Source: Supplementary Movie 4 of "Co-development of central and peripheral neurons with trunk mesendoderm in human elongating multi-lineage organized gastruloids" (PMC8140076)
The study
The authors grow EMLO gastruloids, 3D aggregates made from human induced pluripotent stem cells, and examine the neurons and other cell types in them by immunostaining, single-cell RNA sequencing and live calcium imaging.

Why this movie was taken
It is the baseline recording, before any drug, in a test of opioid compounds on neuronal activity. EMLOs (the paper describes line H3.3.1) were dissociated at day 22, plated as flat adherent cultures on Matrigel-coated coverglass, kept 10 days in BrainPhys medium with growth factors, and loaded with Fluo-4 AM, a dye that brightens when calcium inside the cell rises. Single panel, greyscale, widefield fluorescence, 20x objective; brighter means more Fluo-4 signal. Frames were acquired every 200 ms (50 ms exposure) for a stated 1.5 min and play at 17 frames/s. This file has 113 frames, fewer than that implies, so its real frame spacing is uncertain. No clock or scale bar is visible in the first and last frames.

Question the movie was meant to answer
What calcium activity, if any, do individual neuronal cell bodies show in plain medium over the recording?

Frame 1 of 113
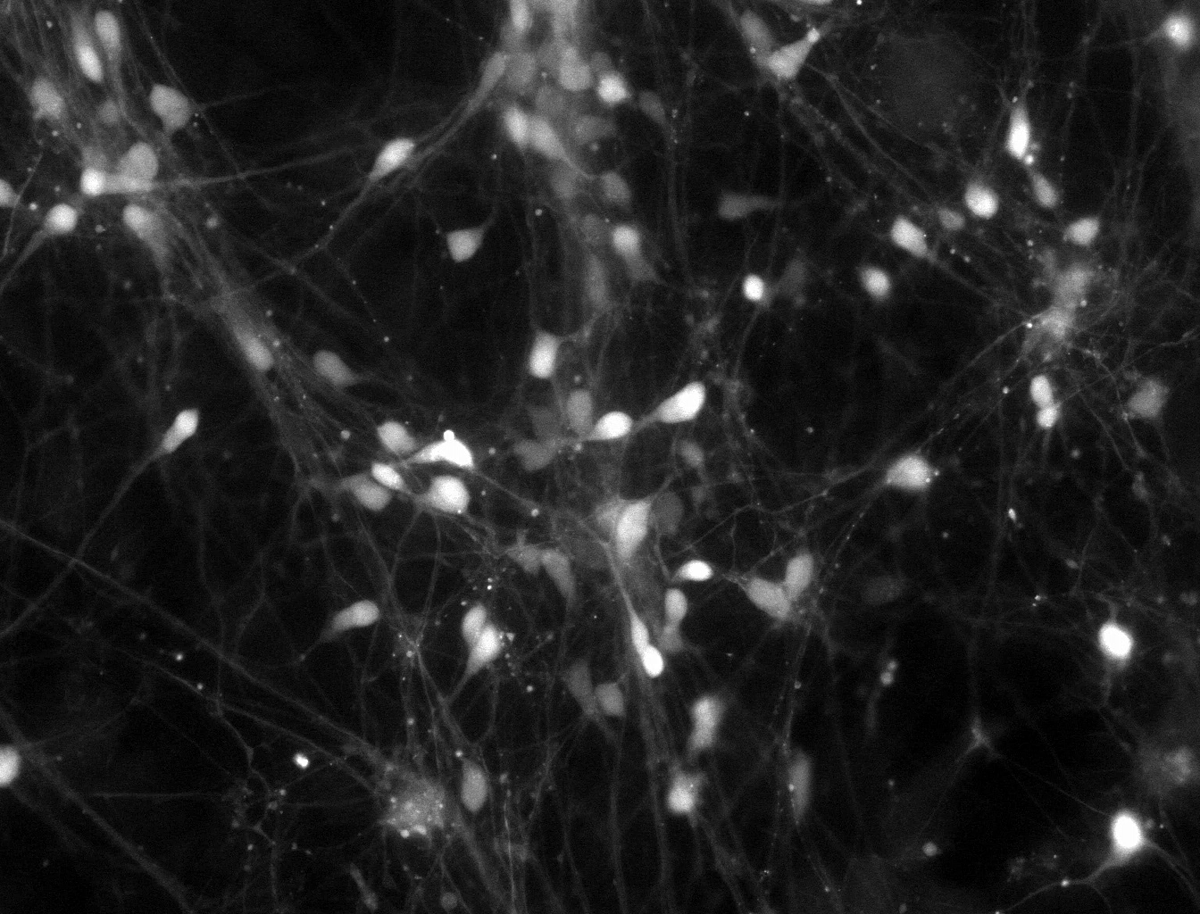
The culture is a human neuronal network rebuilt from dissociated EMLO gastruloids: after ten days on Matrigel, small round, teardrop and spindle-shaped neurons have settled singly and in clusters, and their neurites have gathered into bundles that link one cluster to the next. Thinner processes cross the gaps between bundles, so contacts are plausible, though Fluo-4 cannot show whether they are working synapses. Other EMLO lineages may also be present; shape alone does not identify them.

In neurons generally, a resting cell holds cytosolic calcium near 100 nM by pumping it out or into the ER. Firing opens voltage-gated calcium channels, and receptors or ER stores can add more, so a spike burst gives a fast rise in the soma and a slower decay as pumps and buffers clear it. This drug-free recording asks which somata do this spontaneously, the baseline against which opioids, which typically dampen excitability through Gi/o-coupled receptors, can be judged.

At this moment the somata differ widely in Fluo-4 signal, from faint to near saturation. One frame cannot separate active cells from those that are rounder, took up more dye or, in the brightest compact cells, are perhaps calcium-overloaded and unhealthy. Only change over time will tell.

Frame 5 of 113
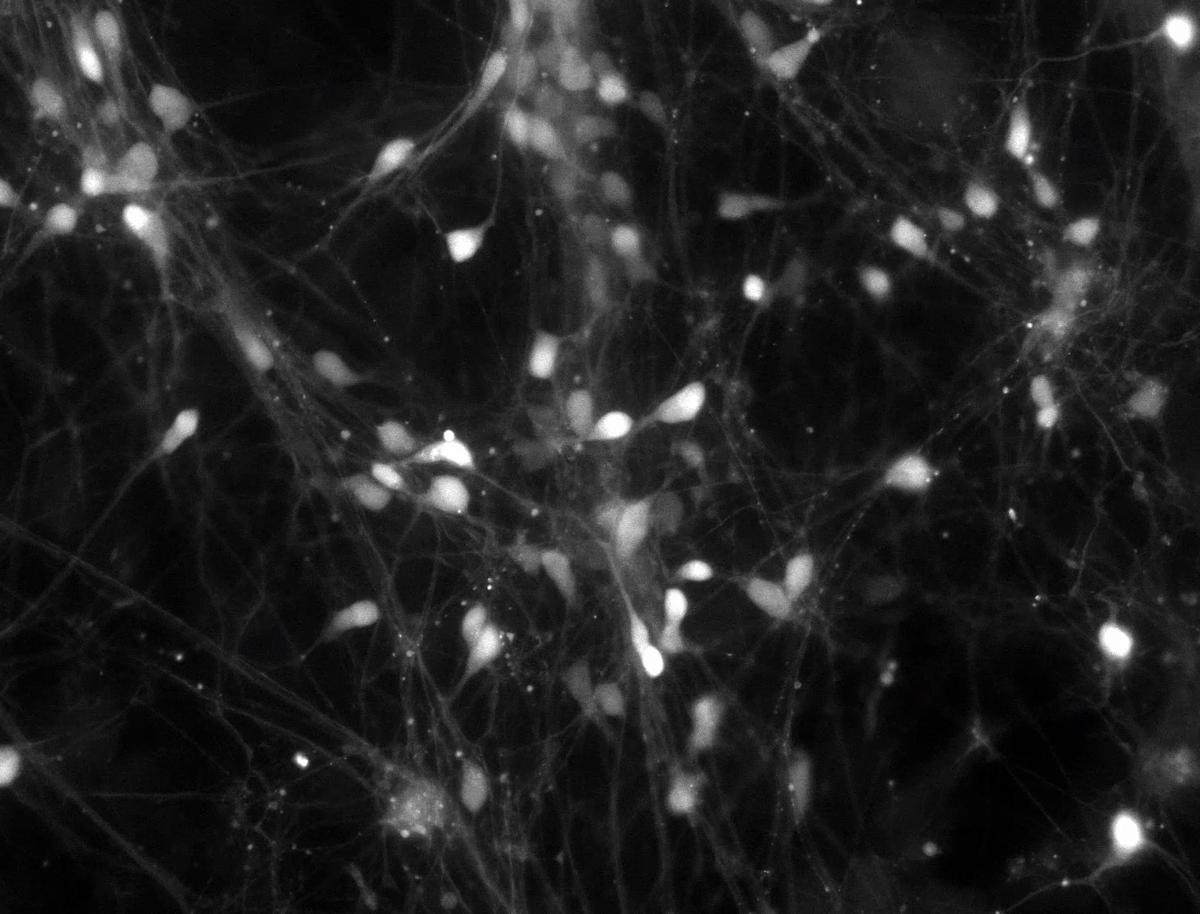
A scattered subset of neurons fires without any drug, and their cytosolic calcium rises within a few frames of one another. The corner neuron at upper right and a neuron at the base of the upper-left cluster climb over frames 2 to 3, and the corner cell's long neurite lights up by frame 3. The isolated teardrop cell left of the central column and a small cell below centre climb over frames 3 to 5, as does the spindle cell beside the top of the column. About half of the other cell bodies hold steady and roughly a third dim slightly, some probably already clearing an earlier transient, so no lamp or focus change explains the rises.

Soma and process brighten nearly together, which fits action potentials opening voltage-gated calcium channels along the cell better than calcium diffusing outward. The multi-frame climb suggests a spike burst, though buffering by dye could also slow it. Such close timing in separated cells hints at shared synaptic drive, but one episode could be coincidence.

The brightest compact somata, lower right, show no clear change, but their signal is clipped, so neither firing nor silence can be read from them.

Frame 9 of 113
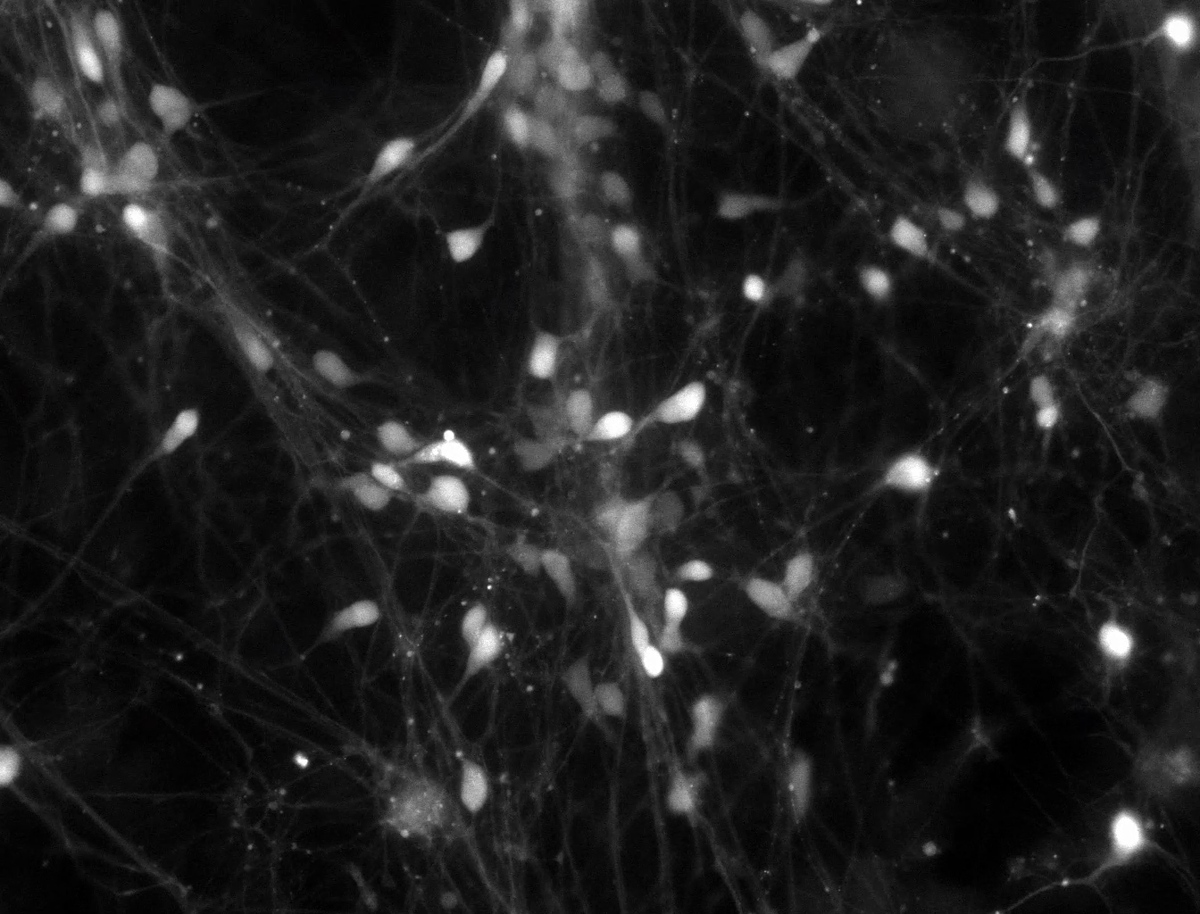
The first neurons to fire are now clearing their calcium while others start, so activity passes between scattered cells rather than stopping or engaging everyone at once. The teardrop neuron left of the central column fades from about frame 7, and the upper-left cluster neuron and the small cell below centre begin to dim by frame 9, as expected when spiking eases and pumps, exchangers and ER uptake outpace entry.

Meanwhile, the large neuron right of centre brightens from frame 6, peaks at frames 7 to 8 and is already easing by frame 9. The spindle cell beside the top of the column, the oval cell low and left of centre, and a faint cell left of the central pair are brighter by frame 9, the last rising only at the end. Opposite changes among cells in one field cannot come from lamp drift, and the staggered onsets weaken the case for one shared drive. Intrinsic firing or local synaptic relay could each explain them; the order alone does not establish a connection.

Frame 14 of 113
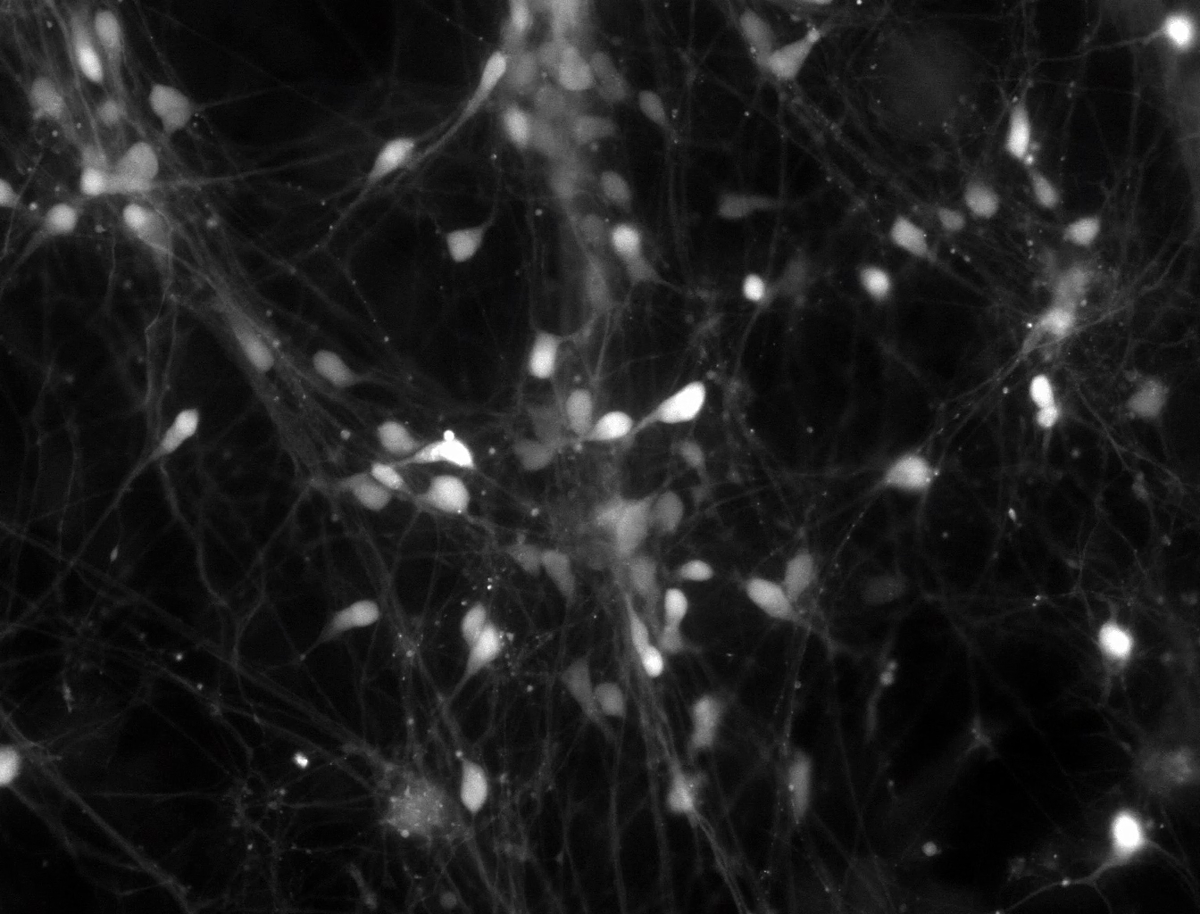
Individual neurons keep firing on their own schedules, sharply enough to separate cells that touch. In the stacked pair near the right-hand cluster, the upper soma holds a low calcium level through frame 12, jumps at frame 13 and nears saturation at frame 14, while its partner barely changes. That abrupt rise suggests a spike burst with calcium entry through voltage-gated channels. The partner's silence argues against strong calcium spread through gap junctions here, though weak electrical coupling could go unseen.

The large teardrop neuron at centre and the crescent-shaped neuron left of centre both step up at frames 9 to 10 with their processes, as does the faint cell lying between them. The teardrop goes on climbing to about frame 13, perhaps through repeated firing, while the crescent starts to clear. Shared input could align the three, but one coincidence does not show it.

Earlier responders are clearing calcium: the large neuron right of centre, the upper-left cluster neuron and the spindle cell beside the column all dim. The long beaded process below the right-hand cluster also fades, while thin neurites at left become easier to see, consistent with axonal activity whose source somata cannot be identified.

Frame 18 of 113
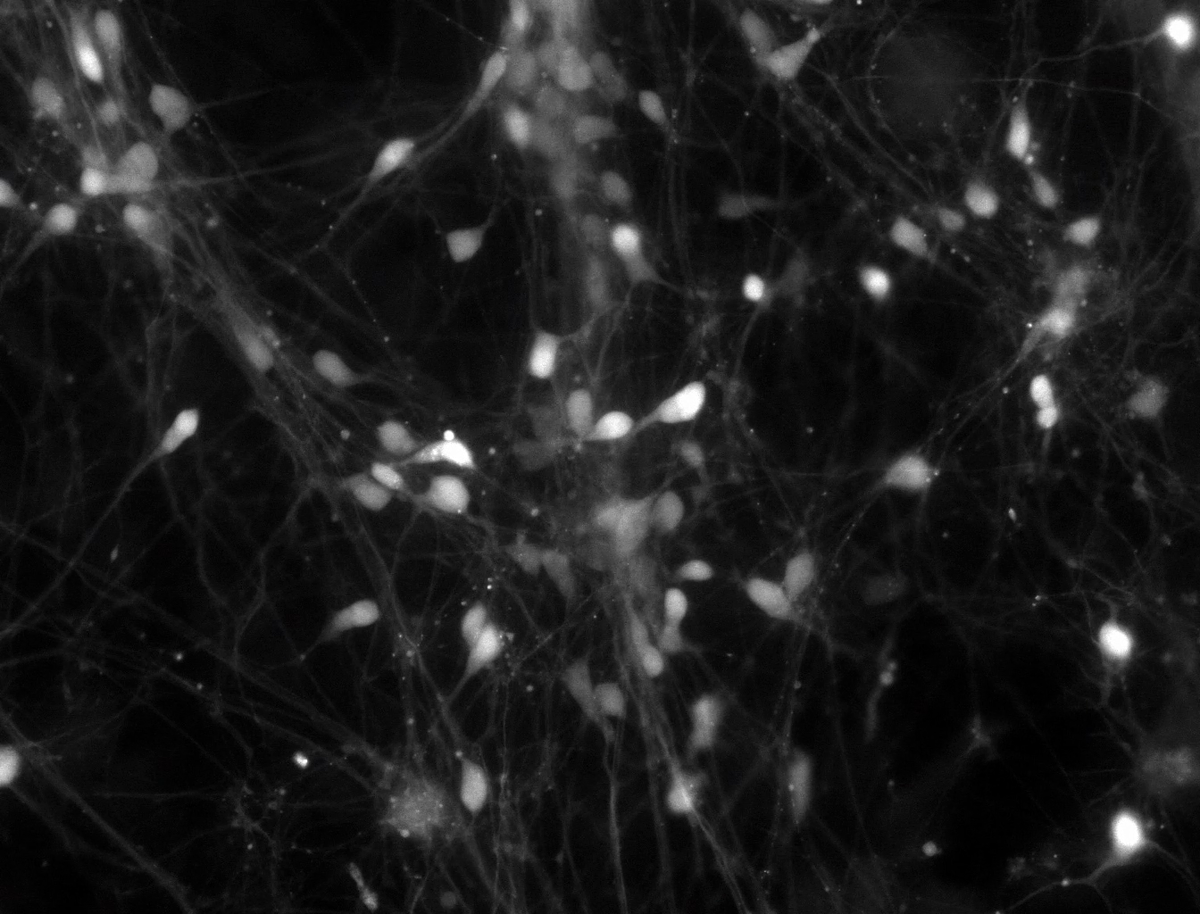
Calcium clearance now dominates in several recently active neurons while a few others start to rise, so firing is still turning over cell by cell. The elongated neuron on the bundle below the central cluster loses almost 40% of its signal from frame 14 to 18 with no second rise. The small cell beside it, one of the first responders, is clearing too, but much more slowly, and the pair of somata at the foot of the bundle hardly changes. Such unequal falls fit the end of separate spike bursts, with membrane pumps, exchangers and ER uptake removing calcium; bleaching would not single out one cell. The spindle cell beside the column also keeps dimming.

By contrast, the upper soma of the stacked pair stays high after its abrupt jump, fading only slightly. Its clearance is slower than its calcium entry, perhaps prolonged by continued spikes or dye buffering.

The round neuron above the right-hand cluster and the small oval cell right of the upper column are brighter by frame 18. A thin process descending from the paired cells below centre also stands out more from frame 16, probably from axonal calcium entry, though its soma shows no matching rise and the process may belong to another cell.

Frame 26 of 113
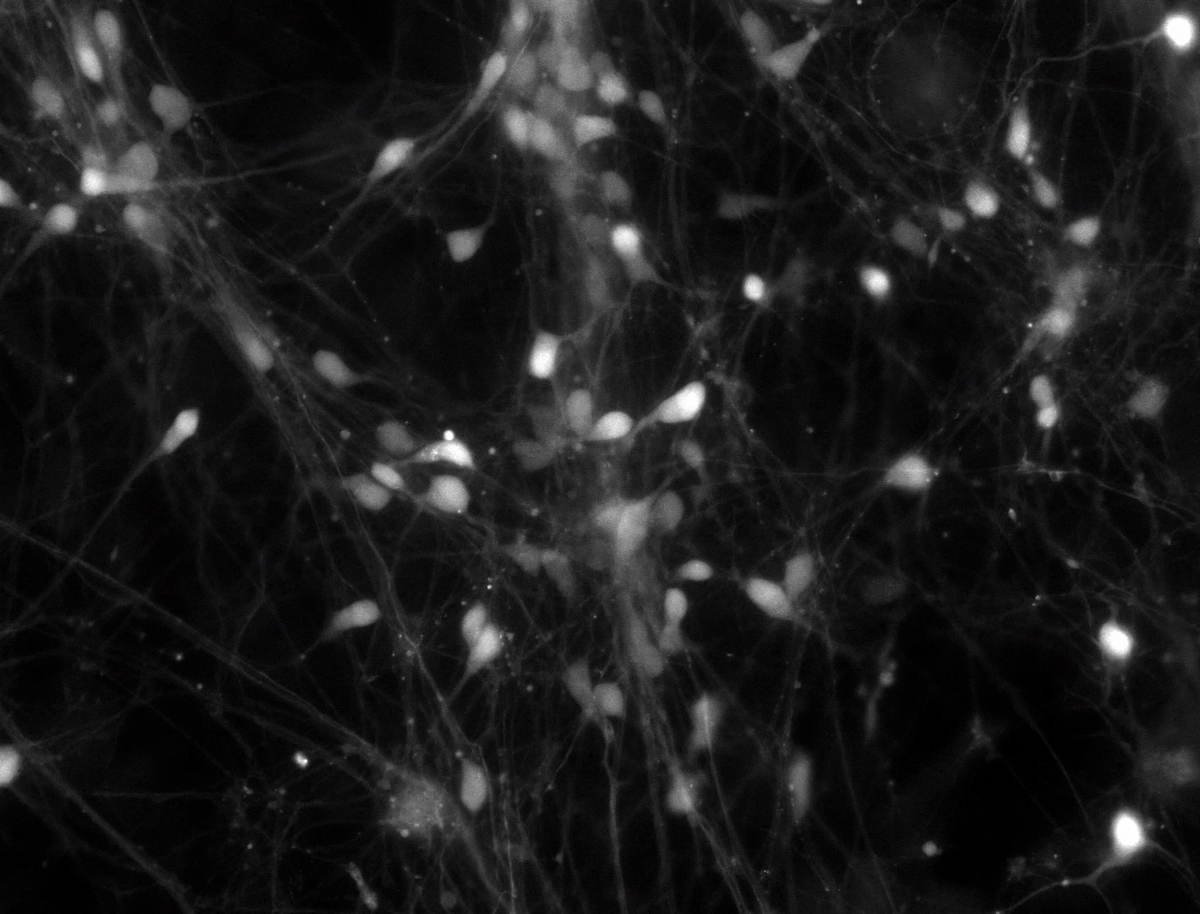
Calcium transients now recur in single neurons as well as moving among them. The large neuron right of centre, which had cleared its earlier rise, climbs again around frames 21 to 22 while a long thin process leading from it toward the central column stands out, then both fade. A repeat in the same cell fits intermittent spike bursts, intrinsic or synaptically driven, better than slow calcium overload.

In the upper central column, several neighbouring somata brighten in sequence: one from about frame 22, then two others by frames 25 to 26. Local synaptic relay could do this, but crowded cells firing independently would look similar. A soma in the clump below centre also rises by frame 26.

The upper soma of the stacked pair has now cleared much of its calcium, showing that its high plateau was reversible. The oval neuron left of the right-hand cluster also falls back. Long neurites crossing the lower left become more distinct, probably from axonal calcium entry.

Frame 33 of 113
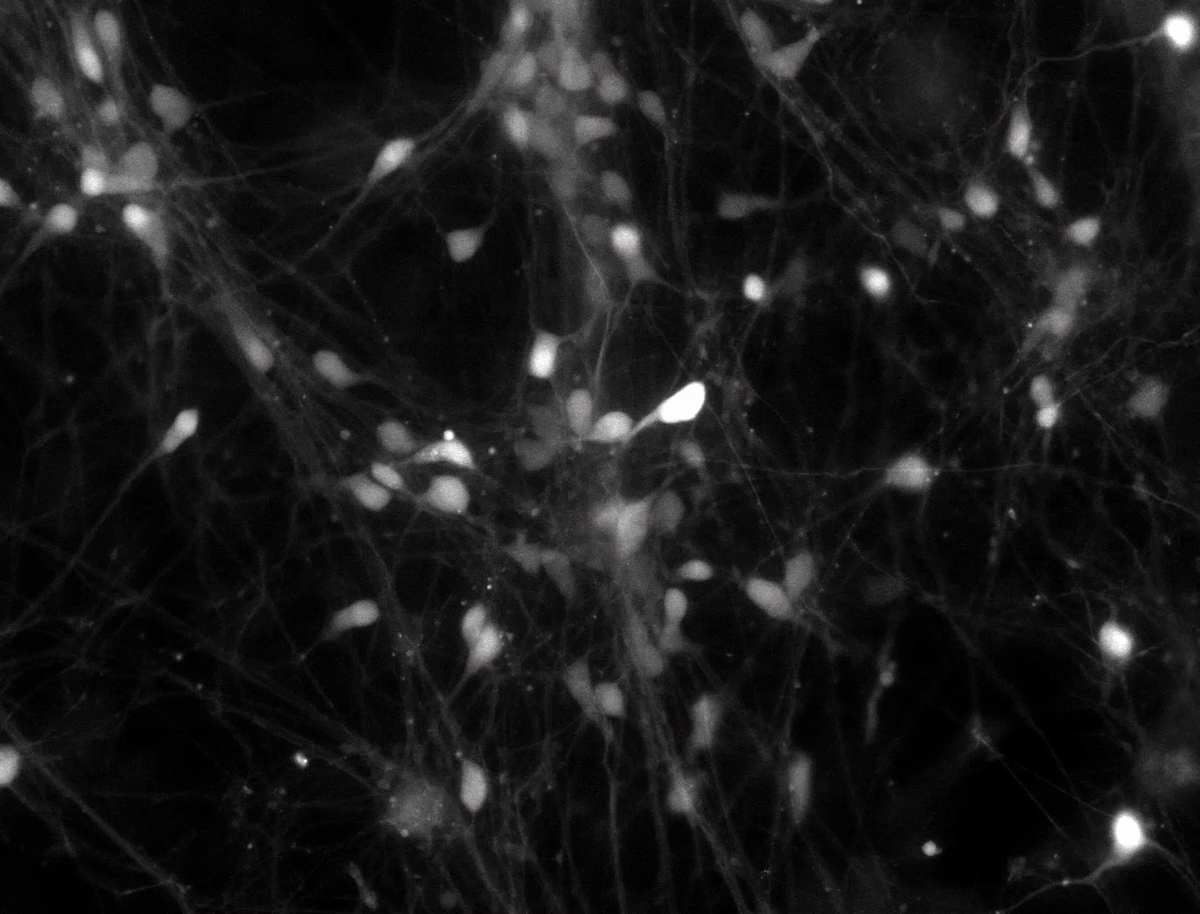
The large teardrop neuron at centre now fires far more strongly than in its earlier gradual climb. Its calcium starts up by about frame 31 and saturates most of the soma by frames 32 to 33, and the process at its base brightens almost together with it. That fits a dense spike burst opening voltage-gated channels across soma and neurite, perhaps with some ER release. The round soma lying against that process barely changes, so calcium stays within the firing cell. The clipped signal hides the true peak.

Over the same frames, thin processes beside the column and above the teardrop become sharper, probably other active axons. Whether any of them drives the teardrop, or belongs to it, cannot be traced. The neuron at the base of the upper-left cluster, one of the first to fire, climbs again from frame 30 to 33, and the oval cell at lower centre also starts a second transient, so both had recovered in between.

Clearance continues elsewhere: the spindle cell beside the upper column and the round neuron above the right-hand cluster dim. The long lower-left neurites also fade, so their rise was a reversible transient.

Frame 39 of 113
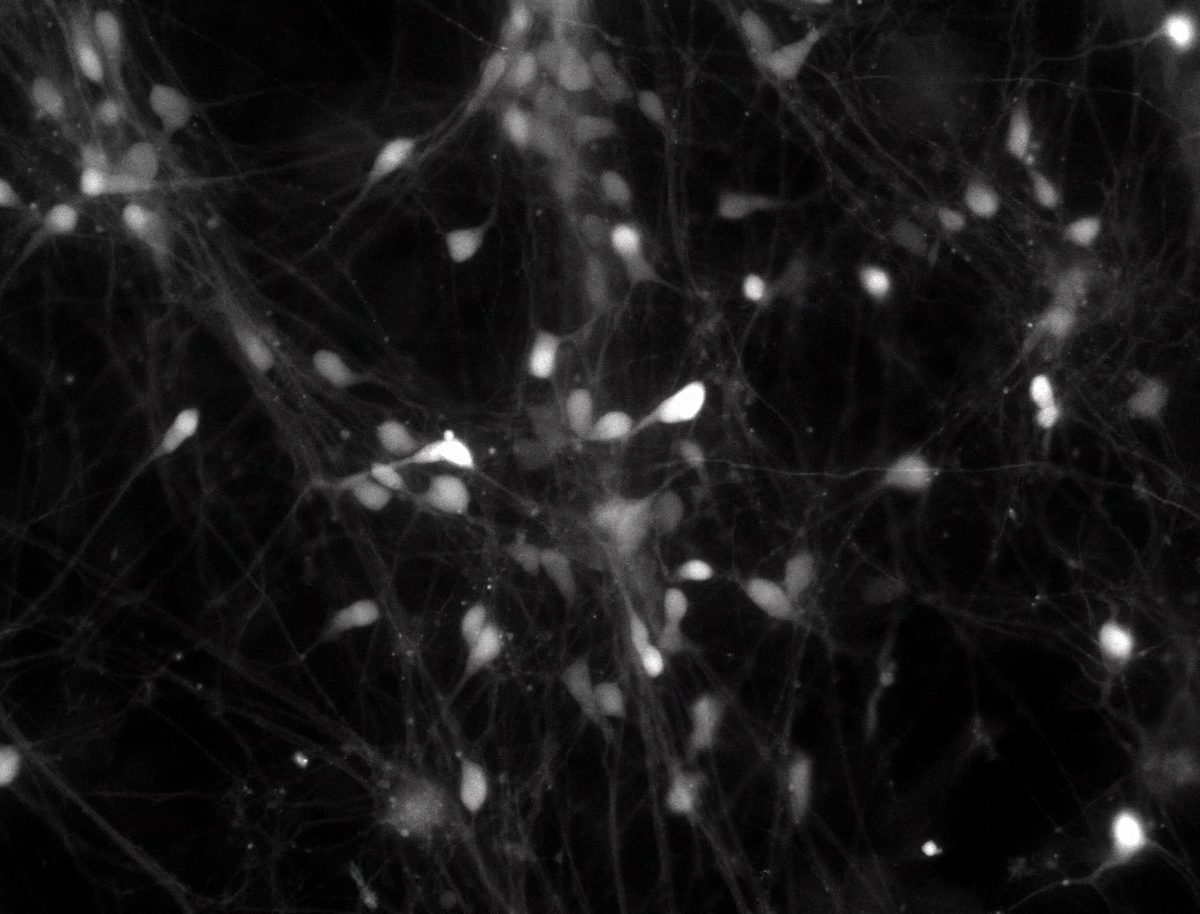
Repeated bursting is now clear in more of these neurons. The upper soma of the stacked pair, which had cleared its first transient, climbs again over frames 37 to 39 while its partner changes little. The elongated neuron on the bundle below the central cluster, last seen decaying, rises again from about frame 36 along its soma and upper process. Both cells had recovered enough to respond again, which argues against lasting calcium overload.

The crescent-shaped neuron left of centre holds steady through frame 38, then jumps at frame 39 with its processes. Such a one-frame rise across soma and neurites fits propagating spikes opening voltage-gated channels. Of the somata around it, the round one below stays flat while the one beside its left process steps up in the same frame; coupling, shared input or chance could each explain that. The small oval cell below centre climbs more gradually from about frame 34.

The teardrop neuron has been clearing calcium since its peak at frame 33: its saturated core shrinks and its unsaturated basal process loses more than 40% of its rise by frame 39. Spiking therefore probably slowed soon after the burst. The thin processes above it fade, as does the neuron at the base of the upper-left cluster.

